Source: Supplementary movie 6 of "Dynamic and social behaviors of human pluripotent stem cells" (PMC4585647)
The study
The authors use long, non-invasive time-lapse imaging of human pluripotent stem cells, plated as single cells, to measure how individual cells move, divide and interact, and to ask whether behavior relates to cell state and fate.

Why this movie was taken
It belongs to the part on the adhesion protein E-cadherin (ECAD). Single human embryonic stem cells (frame label: H9, "h9 sort") were stained for surface ECAD and the pluripotency marker TRA160, sorted by FACS, and seeded sparsely (1,500 cells/cm2) on Matrigel in mTeSR medium with thiazovivin. This movie shows the ECAD+TRA160+ sorted cells. It is a single panel, grey-scale phase contrast, 10x objective, with no fluorescent marker shown. Imaging was in a Nikon Biostation at 37 °C, 5% CO2, one image every 10 min for 96 h (577 rounds; the file has 289 frames, so probably every second round). Medium was changed about every 24 h. Small scale mark at lower left, 10 µm; elapsed time printed at lower right.

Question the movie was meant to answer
What do individual cells of this sorted population do over four days in terms of survival, shape, movement, division and contact with other cells?

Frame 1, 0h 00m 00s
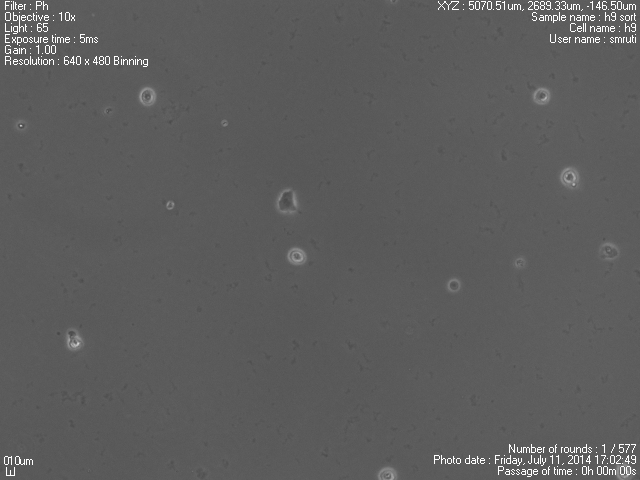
Human embryonic stem cells normally live as a tightly packed epithelium, where E-cadherin on one cell binds E-cadherin on the next and links through catenins to the actin cortex. Here dissociation and sorting have left H9 cells without those partners. In other work, such isolation drives ROCK-dependent actomyosin hypercontraction, blebbing and death; thiazovivin inhibits ROCK, so cells can survive while their integrins grip the laminin-rich Matrigel. The sort chose cells carrying surface E-cadherin and TRA160, but a cadherin needs a neighbour to bind. The experiment therefore asks whether these cells survive alone, spread, crawl, divide and build contacts when they meet or when daughters stay together.

At the start most cells are still rounded, with bright phase halos showing that they stand tall and have barely spread. One cell near the centre is already flat, dark and angular, so it has adhered and begun to spread, and its nearest rounded neighbour lies a few cell diameters away. One cell toward the lower left carries a small lobe, which could be a bleb, debris or a second cell. The smallest round bodies are probably fragments or dying cells from sorting. Almost no cells touch, so E-cadherin junctions are probably largely absent; viability and pluripotency cannot be read from phase contrast alone.

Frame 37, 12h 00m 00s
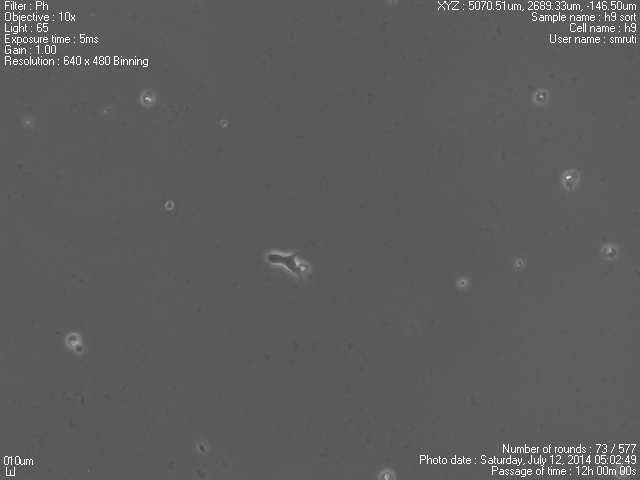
The population has split by fate: one cell is active and divides, while the others never establish themselves on the matrix. The flat central cell keeps its grip for the first hours, changing its angular protrusions as it drifts toward its rounded neighbour. It rounds up near 8 h but flattens again by 9 h, so that first rounding was a reversible loss of grip. It then becomes a strongly phase-bright sphere at 10 h to 10h 20m, and by 10h 40m two flattening bodies are joined by only a thin bridge. A short spherical stage followed by two bodies on a bridge fits mitosis and late cytokinesis. By 11 h the two have drawn together again, and at 12 h they form a narrow-waisted, forked pair. Isolation and sorting therefore did not stop this cell from cycling.

The pair now abuts the neighbour, which never spread and has become shrunken and granular, so it is probably dying and a poor partner for E-cadherin junctions. Most other rounded cells also stay put and turn grainy. Surface E-cadherin and TRA160 at sorting, even with thiazovivin, evidently did not ensure attachment.

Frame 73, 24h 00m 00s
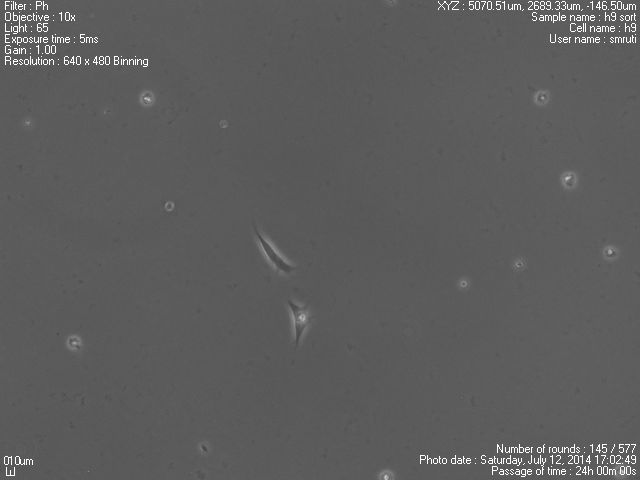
The two daughters stay in contact for more than eleven hours after cleavage and then part. By 14 h their bodies share only a narrow waist, so each has become a separate spindle-forming cell.

From 16 to 20 h the daughters lie end to end and stretch along one axis, each extending a thin process outward. Integrin-based traction at opposite ends probably pulls them apart, while thiazovivin, by lowering ROCK contractility, favours such long, slowly retracting tails. Their contact thins to a point by 21h 40m, is just giving way at 22 h, and by 22h 20m a clear gap separates them; they are still apart at 24 h. Any E-cadherin contact at that small interface did not hold against the pull; cadherin levels now are unknown. Both cells lose their taut shape and shorten their tails once the link fails, as expected if each had been pulling on the other.

The shrunken neighbour travels with the lower daughter and ends up over its body, so it sticks to that cell more than to the Matrigel; engulfment cannot be judged. The other rounded cells remain unspread, and probably most are dead.

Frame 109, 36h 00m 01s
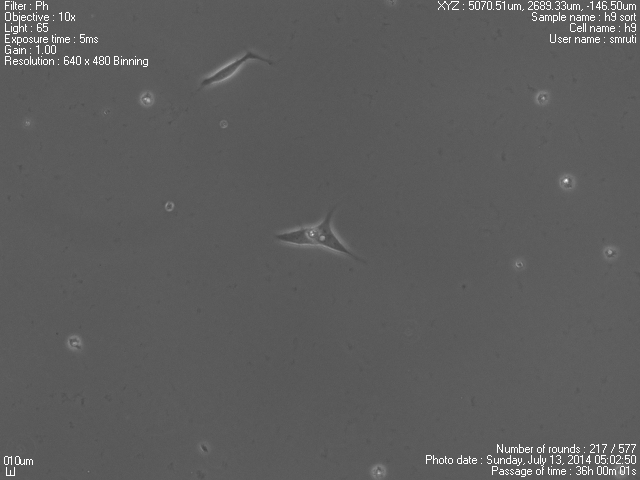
The separated daughters find each other again, and one of them then probably divides. By 26 h the lower daughter, still carrying the shrunken neighbour, has crawled up beside its sister. The sister is compact and apart at 28 h, but at 28h 20m their facing processes touch, about six hours after they parted, and by 30 h the two are stretched end to end on a thin link.

That link shortens at 31 h, and at 31h 20m the sister without the remnant becomes a phase-bright sphere while its partner stays spread. Twenty minutes later a smaller bright ball and a second rounded lump lie in its place, against the partner, and by 32 h both have flattened. This fits mitosis, roughly 21 hours after the first cleavage; a brief loss of grip is the alternative. At 35 h the contracted cluster shows three distinct bodies, which favours division. By 36 h it is a three-pointed shape. E-cadherin may stabilise the broader contact, but junctions are not reported. The two bright bodies on it may be pieces of the dying neighbour.

A solitary spread cell enters from outside the field by 30 h, contracts into a compact, spiky form after 34 h and re-elongates without joining the others, so the founding cell was not the only viable one. The rounded cells still do not spread, and one small body disappears by 28 h, consistent with weak attachment.

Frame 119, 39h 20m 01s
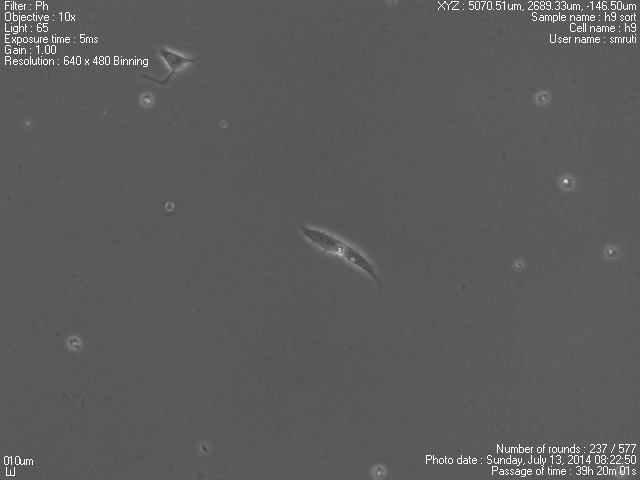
The cells of the cluster hold together through this interval and reorganise as one unit, in contrast to the sisters' earlier parting. They withdraw the third arm during the first hour or so and stretch into a single spindle. Between 37h 40m and 38h 20m the long trailing process shortens quickly, and the spindle then swings to a diagonal with little net travel. Such quick shortening suggests that adhesions at that tip let go while tension pulled it in. Dark cell bodies lie on either side of the bright remnants; after the probable division at 31 h at least one side may hold two cells, but the slender spindle hides their borders. Lasting contact fits E-cadherin engagement, but opposed traction without strong junctions could look similar.

The solitary cell, without a partner, changes direction freely: it is a long spindle at 37 h, shortens by 37h 40m, turns roughly crosswise by 38h 20m, and ends three-armed with a thin, bent process, probably a slowly retracting tail. It moves away from the cluster, so nothing here suggests attraction at this distance. The rounded cells remain unspread.

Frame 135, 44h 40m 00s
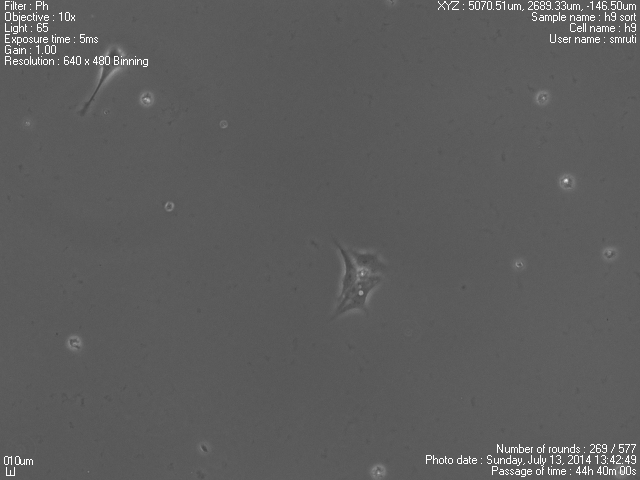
The cluster changes from a taut line into a flat, spread island, and flattening reveals that it holds more than the two sisters. Over the first 1h 40m its spindle shortens and broadens, and by 42 h it is a wide triangle. At 41h a seam already runs along part of the spindle, and at 42h 20m pale seams divide three cells on one flank, each with its own nucleus-like outline and dark nucleoli; a further dark-spotted outline lies in the opposite part. That makes at least three cells and probably four, so at least one division has followed the first. The side-by-side packing enlarges the shared interfaces and would favour E-cadherin contact, although phase contrast cannot show junctions.

The island then sprouts further corners and ends as a polygon with inward-curving edges. Probably new protrusions grip the Matrigel along the flanks as well as at the tips, and actin cables under tension bow the edges between anchored corners. A small residue stays where the old upper tip lay, probably membrane left as it pulled free. No cell rounds up in this interval, and the bright remnants still ride on the island.

The solitary cell keeps repolarising: it is star-shaped at 40-41 h, has a long process at 42 h, contracts by 43 h, then becomes a spindle with a long arm. It drifts farther from the island. The rounded cells are unchanged.

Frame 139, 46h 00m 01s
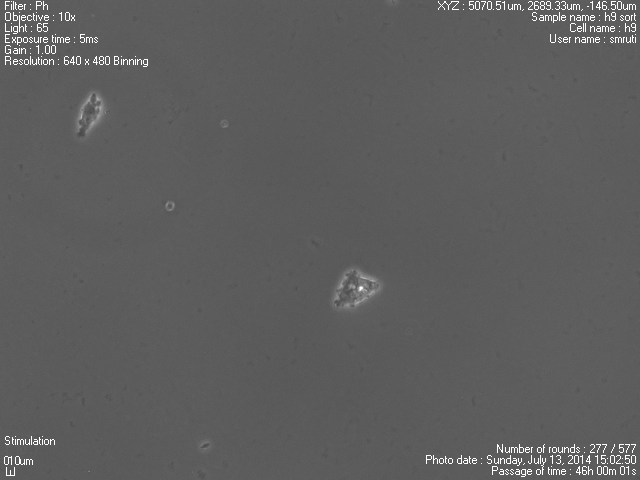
All the spread cells contract abruptly and together between 45h 40m and 46h, so a shared disturbance is far more likely than separate decisions by each cell. The microscope's "Stimulation" mark is on from 45h to 46h 20m, but the cells and the unspread bodies are unaffected until the step ending at 46h, so the disturbance itself probably falls there. Until then the island keeps a three-cornered spread shape, while the solitary cell's body follows its long arm, making that arm a leading process. Within one 20-minute step, both the island and the solitary cell lose their processes and become compact, phase-bright and knobbly, like blebbing cells.

Eight or so unspread bodies vanish in the same step, which fits fluid flow during a medium change and confirms their weak attachment. The spread cells stay where they were, so their matrix grip survives. Shear, cooling, or a pH or osmotic shift could trigger contraction; if the fresh medium lacks thiazovivin, returning ROCK activity would drive actomyosin hypercontraction and blebbing. Contact between the island's cells evidently does not shield them. Respreading would indicate stress, while continued shrinkage would indicate death.

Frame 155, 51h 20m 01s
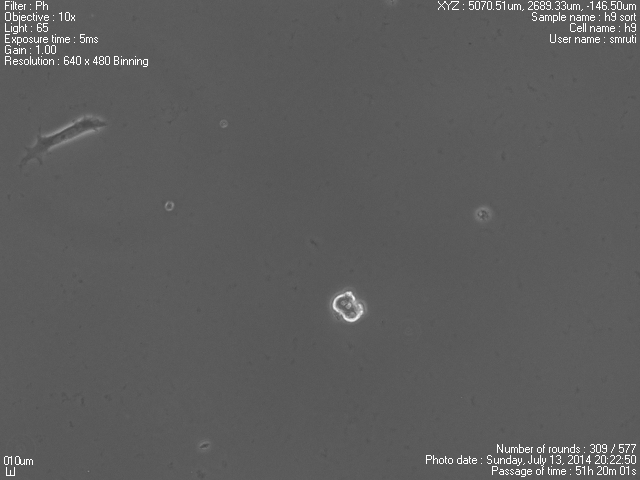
The contraction at 46 h was reversible, but in the island it recurs. By 47 h both the island and the solitary cell have respread, and a new round body has arrived with the flow. The island then draws up into a ragged, knobbly form again at 47h 40m, 48h 20m and 49h 20m, and each time is smooth-edged again by the next 20-minute frame. Rapid cycles of blebbing contraction and regrip fit raised actomyosin contractility, perhaps because the fresh medium restrains ROCK less, but the movie does not report ROCK activity. The solitary cell stays flat with a clear nucleus and ends with a branched, ruffled end that probably explores the matrix, so it does not share these cycles.

By 49h 40m the island is flat and pale seams separate at least three lobes, so it is multicellular. It narrows by 50h 40m and from 51 h is compact, lobed and intensely phase-bright, smoother than the earlier ragged contractions. Because the solitary cell does not follow, this rounding is internal to the island. Mitotic rounding of some of its cells is plausible, but so is contraction; no chromosomes or cleavage are resolved. The bright round inclusions travel with the island, so they could be engulfed remnants or vacuoles. The arriving round body never spreads.

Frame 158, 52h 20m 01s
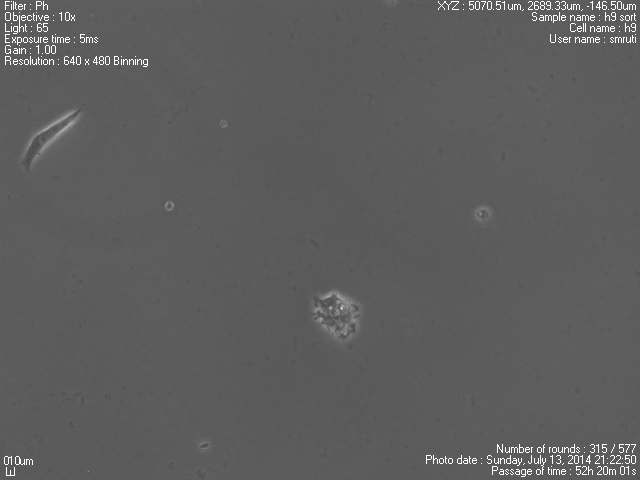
The island leaves its smooth rounded state through a ragged form, most likely respreading. It is still compact and bright-edged at 51h 40m. By 52h it has lost most of its halo and forms a smooth, lower oval, and 20 minutes later it covers more area with a granular body and a margin broken into dark knobs. The same ragged form was followed by a smooth, spread island each time between 46 and 50 h, so short ruffles or blebs on cells regaining their grip are the likeliest reading; apoptotic blebbing is possible. Whether any cell divided while round cannot be told, because the cells are piled together and their nuclei are hidden. The rounded stage lasted about an hour, compatible with mitosis of one or more cells. Renewed smooth protrusions would show survival; persistent granularity without movement would favour death.

The solitary cell remains well attached. It withdraws its lower branches by 51h 40m, briefly flares its upper end at 52h, then tapers it while swinging into a bent spindle, so its repolarisation continues and the rounding is confined to the island. The unspread bodies do not change.

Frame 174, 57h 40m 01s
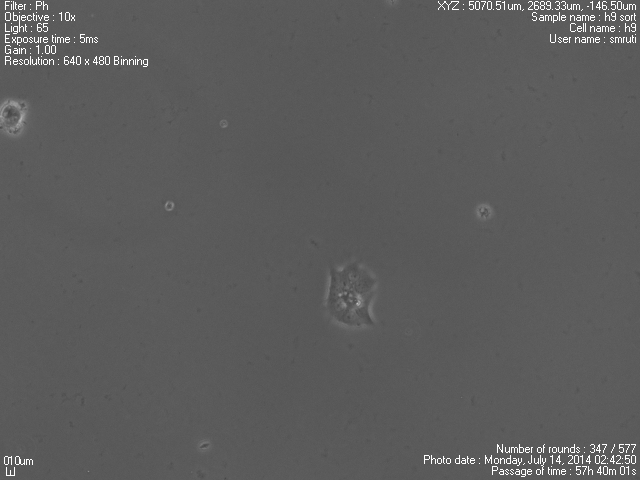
The island survives and flattens enough to show that it is a group of cells. By 52h 40m the ragged margin is already smooth, and by 53h 20m the cells are flat with several pointed processes and separate nucleus-like outlines. At 55h a long process reaches to one side of a bent body. They withdraw it, stretch along a new axis by 56h, and at 56h 20m a bright seam splits the upper part. They finish as a broad, low sheet. At least five nucleus-like outlines with dark nucleoli can be picked out when it flattens, more than the three or four at 42h, so divisions during the rounding at 51h are likely though not seen. The cells stay together throughout, which fits continued adhesion.

The solitary cell now probably divides. Still spread at 55h, it is a smooth, phase-bright sphere from 56h to 56h 40m; at 57h it is a bent, bright body partly cut off by the field edge, which could be a cleaving cell, and by 57h 40m it has lost its halo and has a granular body with a knobbly margin. A spherical stage of about an hour followed by ruffled respreading fits mitosis, but the edge hides any second daughter, and injury remains possible. The unspread bodies stay inert.

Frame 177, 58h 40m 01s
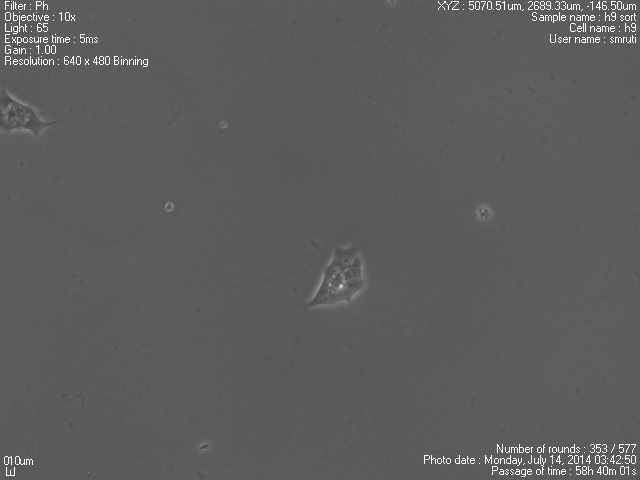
The solitary cell has most likely become two daughters, which rebuild a matrix-gripping shape within an hour, so its knobbly stage at 57h 40m was early respreading rather than death. By 58h it is flat and angular, with two round outlines holding dark nucleoli, and a dark line runs between them at 58h and 58h 20m. Two nuclei with a line between them, after a spherical stage, favour two closely apposed daughters over one binucleate cell, although the field edge cuts them off. At 58h 20m one sends out a process with a splayed tip, probably a small actin-driven lamella. By 58h 40m this has narrowed to a fine point, so the tip has probably stopped advancing or begun to retract.

The island pulls its broad sheet into a many-cornered star by 58h, when at least five nucleus-like outlines are visible, then lengthens one corner and draws in the opposite flank, becoming a narrower, taller wedge. Tension between anchored corners probably drives this. Its cells remain together, without rounding. The unspread bodies do not change.

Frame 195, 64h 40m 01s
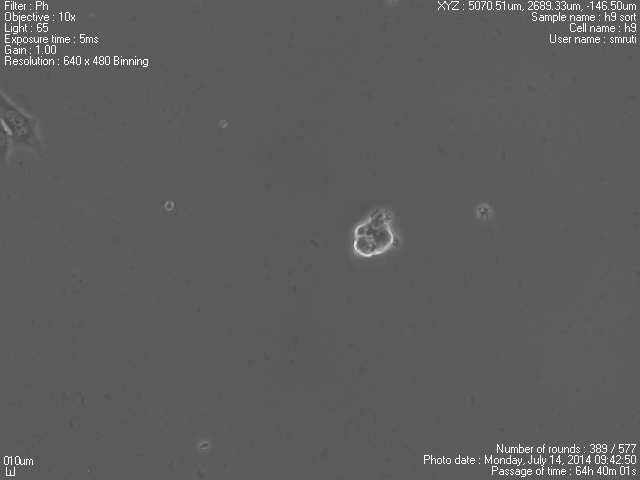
The island crawls for five hours as one adherent unit, then contracts abruptly. It keeps swapping anchors: many-cornered at 59h 40m, it becomes three-armed by 60h 40m and tall by 61h 40m, then draws in its lower end and travels about a body length by 63h 40m. About eight nucleus-like outlines with dark nucleoli can be counted when it is flat at 63h 20m, some set apart by thin lines, so this is a small multicellular colony that has grown through divisions mostly hidden by its rounding.

By 64h 20m one side has thickened, and by 64h 40m the island has collapsed in place into a lobed, phase-bright mass with a granular cluster where its upper process had been. Actomyosin contraction with blebbing is likely; mitotic rounding of some cells or early apoptosis could look similar. The unspread bodies stay put and the edge cells remain flat, arguing against a medium-change shock. Earlier recoveries make death uncertain.

At the edge, a bright seam from 59h onward lies between two bodies, each with nucleus-like outlines, favouring two daughters over one binucleate cell.

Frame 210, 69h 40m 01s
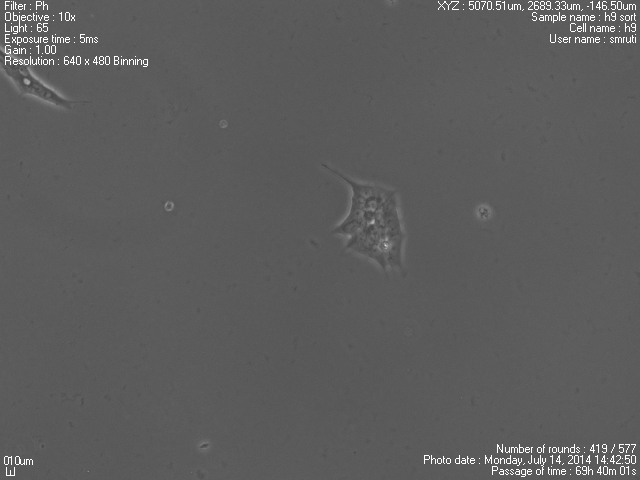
The island survives again, so the contraction at 64h 40m was reversible, although this recovery takes hours. By 65h 20m the granular cluster at its upper end is gone, probably blebs reabsorbed as the cortex regained control. The island then becomes a smooth, two-pointed lens at 66h 20m and a lower, ragged-edged sheet around 67h, and is broad and flat by 68h. This order suggests that contractility relaxes first, then actin-driven protrusions rebuild grip on the Matrigel all round. By 68h 40m it holds long opposing processes; an hour later the lower one has given way to short spikes, while the upper one persists beside a concave, probably tensioned edge. The flat sheet covers more ground than before it rounded and contains roughly ten nucleus-like outlines, one in a cell that juts from the flank at 69h 40m, so some cells may have divided while round; no cleavage is resolved. The cells stay together, consistent with E-cadherin adhesion.

At the field edge, the flat pair draws into a compact spindle farther up by 66h 20m. Between 67h 20m and 68h 20m that spindle broadens and shows two nucleated bodies side by side with a seam between them, so both daughters are present and still together. They then lengthen again and trail out a thin process. The unspread bodies stay inert.

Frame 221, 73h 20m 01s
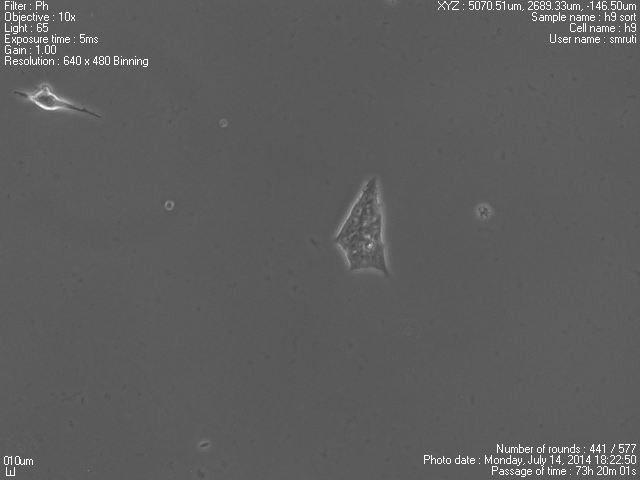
One of the two edge daughters rounds up on its partner, while the island only changes shape, so this looks like a local event rather than a shared shock. From 71h to 72h the two are clearly separate cells: a flat upper one with a large nucleolated nucleus, and a spindle-shaped lower one carrying bright inclusions, with a notch and a bright seam between them. At 72h 20m the upper cell pulls in its broad margin, and by 72h 40m it is a smooth, phase-bright oval on the spindle. By 73h 20m it is small and very bright, with a knob on one flank that could be a bleb. Thin processes still extend from both ends, and they probably belong at least partly to the partner, which would then keep its Matrigel anchors. Mitotic rounding, contraction or injury of the upper cell could all look like this.

The island shortens its long upper process by 71h 20m, pushes out a side corner by 72h, then withdraws it to form a tall wedge. Probably anchors are lost and rebuilt while its cells stay together. The unspread bodies are unchanged.

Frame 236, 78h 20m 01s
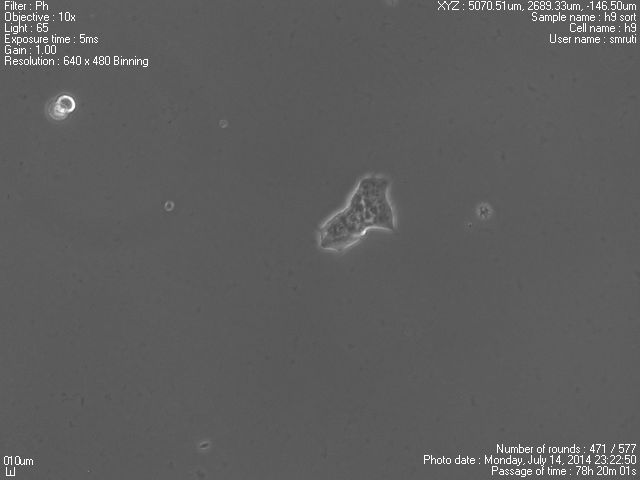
The edge cells are lost one after the other, and the first now looks apoptotic. The rounded cell stays bright on its spread partner through 74h 40m, then throws out a short chain of bright beads at 75h; by 75h 20m and 75h 40m its whole body is a cluster of bright blebs, while the partner beneath remains a flat spindle with both processes. At 76h it has smoothed into a small phase-bright sphere that never respreads. Such a violent bleb phase ending in a condensed sphere, hours after rounding, is typical of apoptosis in other cultured cells and unlike the brief rounding that preceded division earlier in this movie.

The partner shortens to a ragged patch with its nucleus still visible by 76h 40m, rounds up at 78h, and by 78h 20m only two overlapping rounded bodies remain, without processes. Whether this second rounding is mitotic, a loss of grip or early death cannot yet be told.

The island stays spread, so the trouble is local. It shifts its anchors from a wedge to a broad triangle by 77h 20m, then withdraws its points into two lobes around a notch. The notch could mark a cell-cell boundary, or just a tensioned edge.

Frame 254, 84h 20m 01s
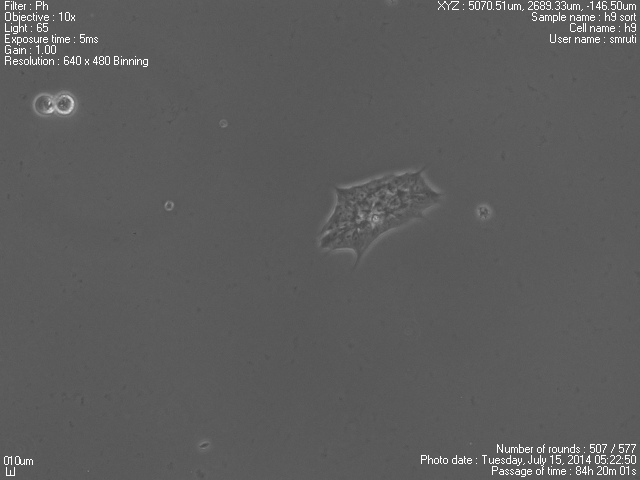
The island narrows, then spreads into its broadest sheet of this interval, while the second edge cell follows the first into probable apoptosis. By 79h 20m the island has withdrawn its corners into a smooth club, and an hour later it is a waisted band with new spikes at its upper end. A long process reaches out by 81h 20m, then the flanks fill in and new corners give a many-pointed polygon by 84h 20m. Protrusions and fresh Matrigel anchors probably flatten the cells, with tension bowing the edges between anchors. The earlier notch disappears, so it was not a lasting split. As the sheet flattens at least a dozen nucleus-like outlines with nucleoli show, mostly near its margins, so the colony has kept growing; the individual divisions are not seen.

At the edge, the later-rounding cell is a smooth bright sphere until 79h 20m, then bursts into bright beads at 79h 40m and throws out a ragged arm by 80h. The beads and arm are drawn back over the next two hours into one swollen body. Both cells end round, granular and side by side. Blebbing followed by ballooning, without respreading, favours apoptosis over mitosis, although phase contrast cannot prove it.

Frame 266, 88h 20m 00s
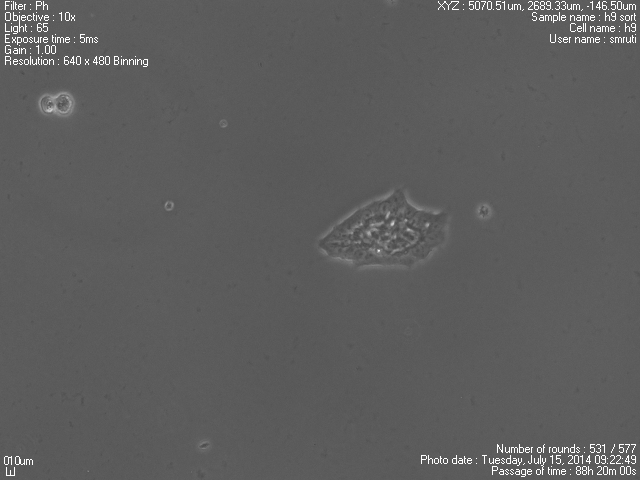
The island reshapes around its anchors and sorts its contents into a granular middle and a thin, clearer rim. By 85h 40m it has drawn in its upper corners and extended one long process almost to the granular unspread body, then shortens it without picking that body up. By 87h it has many corners with concave, probably tensioned edges. At 88h 20m it has one pointed end and a broad, ragged opposite margin, perhaps a new leading side.

From about 86h 20m a dark-edged ring surrounds the granular middle, while a dozen or more small nucleolated outlines, probably nuclei, lie further out in the flat rim. Cells heaped in the centre, with flatter cells around them, would produce this, as in small stem cell colonies that thicken before they widen. One multinucleate cell is unlikely, because seams between nucleated cells were visible when the island was younger and flat.

The edge cells shrink and dull abruptly between 87h and 87h 40m, becoming coarsely granular. Loss of membrane integrity after apoptosis is likely, strengthening the case for death.

